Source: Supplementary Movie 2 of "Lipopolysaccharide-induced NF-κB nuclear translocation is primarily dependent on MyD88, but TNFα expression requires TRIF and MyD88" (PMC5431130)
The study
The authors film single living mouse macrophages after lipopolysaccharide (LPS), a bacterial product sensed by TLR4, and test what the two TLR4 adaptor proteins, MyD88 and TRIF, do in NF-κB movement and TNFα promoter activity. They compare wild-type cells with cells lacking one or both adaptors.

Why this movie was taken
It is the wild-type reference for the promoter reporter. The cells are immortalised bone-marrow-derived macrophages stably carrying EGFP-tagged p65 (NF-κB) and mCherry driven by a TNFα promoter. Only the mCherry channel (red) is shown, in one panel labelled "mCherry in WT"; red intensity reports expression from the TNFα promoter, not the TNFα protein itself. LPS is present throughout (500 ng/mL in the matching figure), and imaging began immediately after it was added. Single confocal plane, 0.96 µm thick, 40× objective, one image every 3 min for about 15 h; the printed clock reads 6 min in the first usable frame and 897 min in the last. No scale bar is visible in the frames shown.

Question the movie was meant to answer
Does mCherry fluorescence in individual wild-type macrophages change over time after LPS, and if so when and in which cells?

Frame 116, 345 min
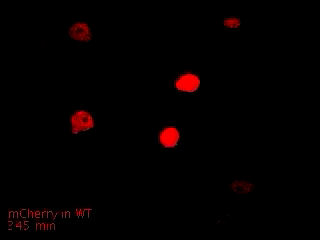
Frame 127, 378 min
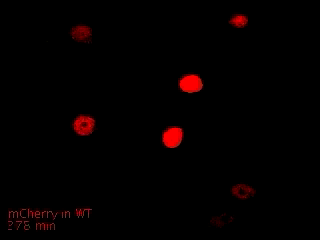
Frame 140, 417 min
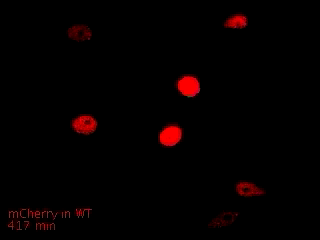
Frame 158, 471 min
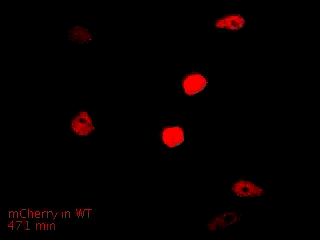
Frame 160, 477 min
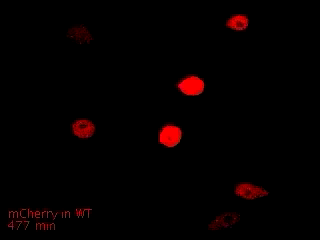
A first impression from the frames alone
Strong responders stay at the ceiling for hours after p65 leaves the nucleus, while weak cells lose reporter quickly. The upper cell falls from a clear body at 345 min to a faint one at 471 min. The second responder stays saturated until about 770 min although the notes place its p65 mostly outside the nucleus from about 330 min. If reporter were lost equally fast in both, the second responder would need a level far above the ceiling or continued synthesis with little nuclear p65. Long-lived mRNA, p65-independent transcription, residual nuclear p65 or cell-specific turnover are possible. In other work TNF mRNA stability is regulated by p38/MK2, but this matters here only if the construct carries the TNF 3' UTR. Black-level clipping also makes dim cells appear to fade faster, so the puzzle may be partly display.

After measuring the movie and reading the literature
One bright macrophage holds its glow for hours
In 1 of 2 strongly responding macrophages the red TNF-promoter reporter stays at the display ceiling until about 765 minutes although tagged p65 is mostly out of the nucleus from about 400 minutes; continued reporter production is the likeliest but untested cause, and dim cells differ among themselves rather than all fading fast.

What is untested comes first: no raw data, no transcription or translation block and no second wild-type reporter movie are available, so the cause of the hold is inferred.

Of two strong responders, one (S2) shows the claimed behaviour. Its reporter is at the display ceiling from about 260 to 765 min, then dims to 137 of 255 by 894 min. Its p65 pulses, with a weak last entry near 365 min, and is largely excluded from about 400-420 min. The other (S1) keeps re-importing p65 to about 640 min and never leaves the ceiling, so it is no test.

Weak cells do not behave as one class. The upper-left cell peaks at 237-297 min and fades; the upper-right and both lower-right cells stay near maximum until about 530-550 min. Where p65 exit can be judged, reporter is maintained at least 100 min afterwards in 3 of 4 cells; the middle-left cell, falling about an hour after exit, is against. Only S2 exceeds 300 min.

Black clipping (background 0) makes dim cells seem to fade faster. One half-life of 135 min fits all falls moderately, but free rates fit better and are unidentifiable, so equal loss is possible, not shown. Could S2 simply have started far higher? Fig. 3e has two wild-type cells near 10-fold. Against it, S2's measured rise with synthesis stopped at 390 min predicts leaving the ceiling at 464-580 min; synthesis must last to about 500-650 min. A dark spot in S2 suggests a level under twice the ceiling, but this gauge underestimates at 640-730 min and cannot bound the level at 310-430 min. Shared-rate models also misfit the late falls of two weak cells.

The ordinary reading is translation of lingering mRNA, or modest continuing transcription; the movie cannot separate them. The earlier RAW G9 reporter carries a destabilising PEST sequence and is read at 16 h against 40 min for p65. mRNA lifetime is known to let NF-kB targets outlast its oscillations.

The paper states a peak near 450 min and a fall in 'most' wild-type cells, well after mean p65 peaks, and pictures a cell still saturated at 900 min; its traces stop near 450 min. What remains is one cell's hold relative to its own p65, a modest case of a known kind.

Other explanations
1. Equal loss, strong cells start far higher (the finding's refuter): about 25%. For: ceiling hides S2 for about 500 min; Fig. 3e has two WT cells near 10-fold and most below 3.5. Against: by hand calculation from the fitted values, decay alone from 390 min needs a peak about 3-8 times the ceiling; the rise-rate model reaches about 1.5-1.9 times (390-490) and the dark spot, itself imperfect, suggests less than 2 times.
2. Cell-specific turnover, slower in S2: about 15%. For: S2-own fit 172 vs 107 min, and the free-rate fit is clearly better than shared. Against: free rates are unidentifiable, and give S2 343 min, within the range of the others (298-742).
3. Residual or invisible nuclear p65, or other NF-kB subunits: about 10% as main cause. EGFP is black-clipped too. S1 visibly re-imports to about 640 min; S2 does not.
4. Bleed-through, focus, shape or bleaching: unlikely. S1 and S2 are EGFP-bright but mCherry-zero at 9-69 min; bleaching would affect every cell. UL's final loss after about 765 min comes with swelling and later blebbing, but its 339-459 min fade precedes that.

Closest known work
Nearest: PMC5332015 (opened). RAW G9 dual reporter, GFP-RelA plus Tnf promoter-mCherry-PEST; p65 is read at 40 min and mCherry at 16 h, each at its time of peak activation. Same: reporter outlasts the first p65 wave by hours. Differs: fixed times, well-level readout, other cell line.
PMC4798970 (opened in passages): NF-kB oscillates while mature transcripts accumulate or reset according to mRNA degradation rate. Same: output persisting past nuclear p65 can come from stable mRNA. Differs: TNF-stimulated GFP-p65 knock-in cells, RNA measurements, no per-cell reporter hold.
PMC5431130 (source, opened): see above.
PMC9495616 (not opened; abstract only): review of post-transcriptional NF-kB control.
Reference 31, the original reporter paper, was not found by search and is untested.
Left as new: only the per-cell duration of the hold after p65 exit, in one cell (S2).

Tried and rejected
Edge width of clipped cells as a brightness gauge: about 2.8-2.9 px throughout in S1, probably set by resizing and compression. Naive log half-lives: biased by offset. Free-rate fit: best rms but offset 236 and half-lives to 742 min, not identifiable. Darkest-patch p65 proxy: unreliable in LRu, LRl and the late diffuse UL, so an earlier reading that LRu lost p65 at about 350 min is withdrawn. Dark-spot gauge: kept only as weak evidence because it underestimates at 640-730 min.

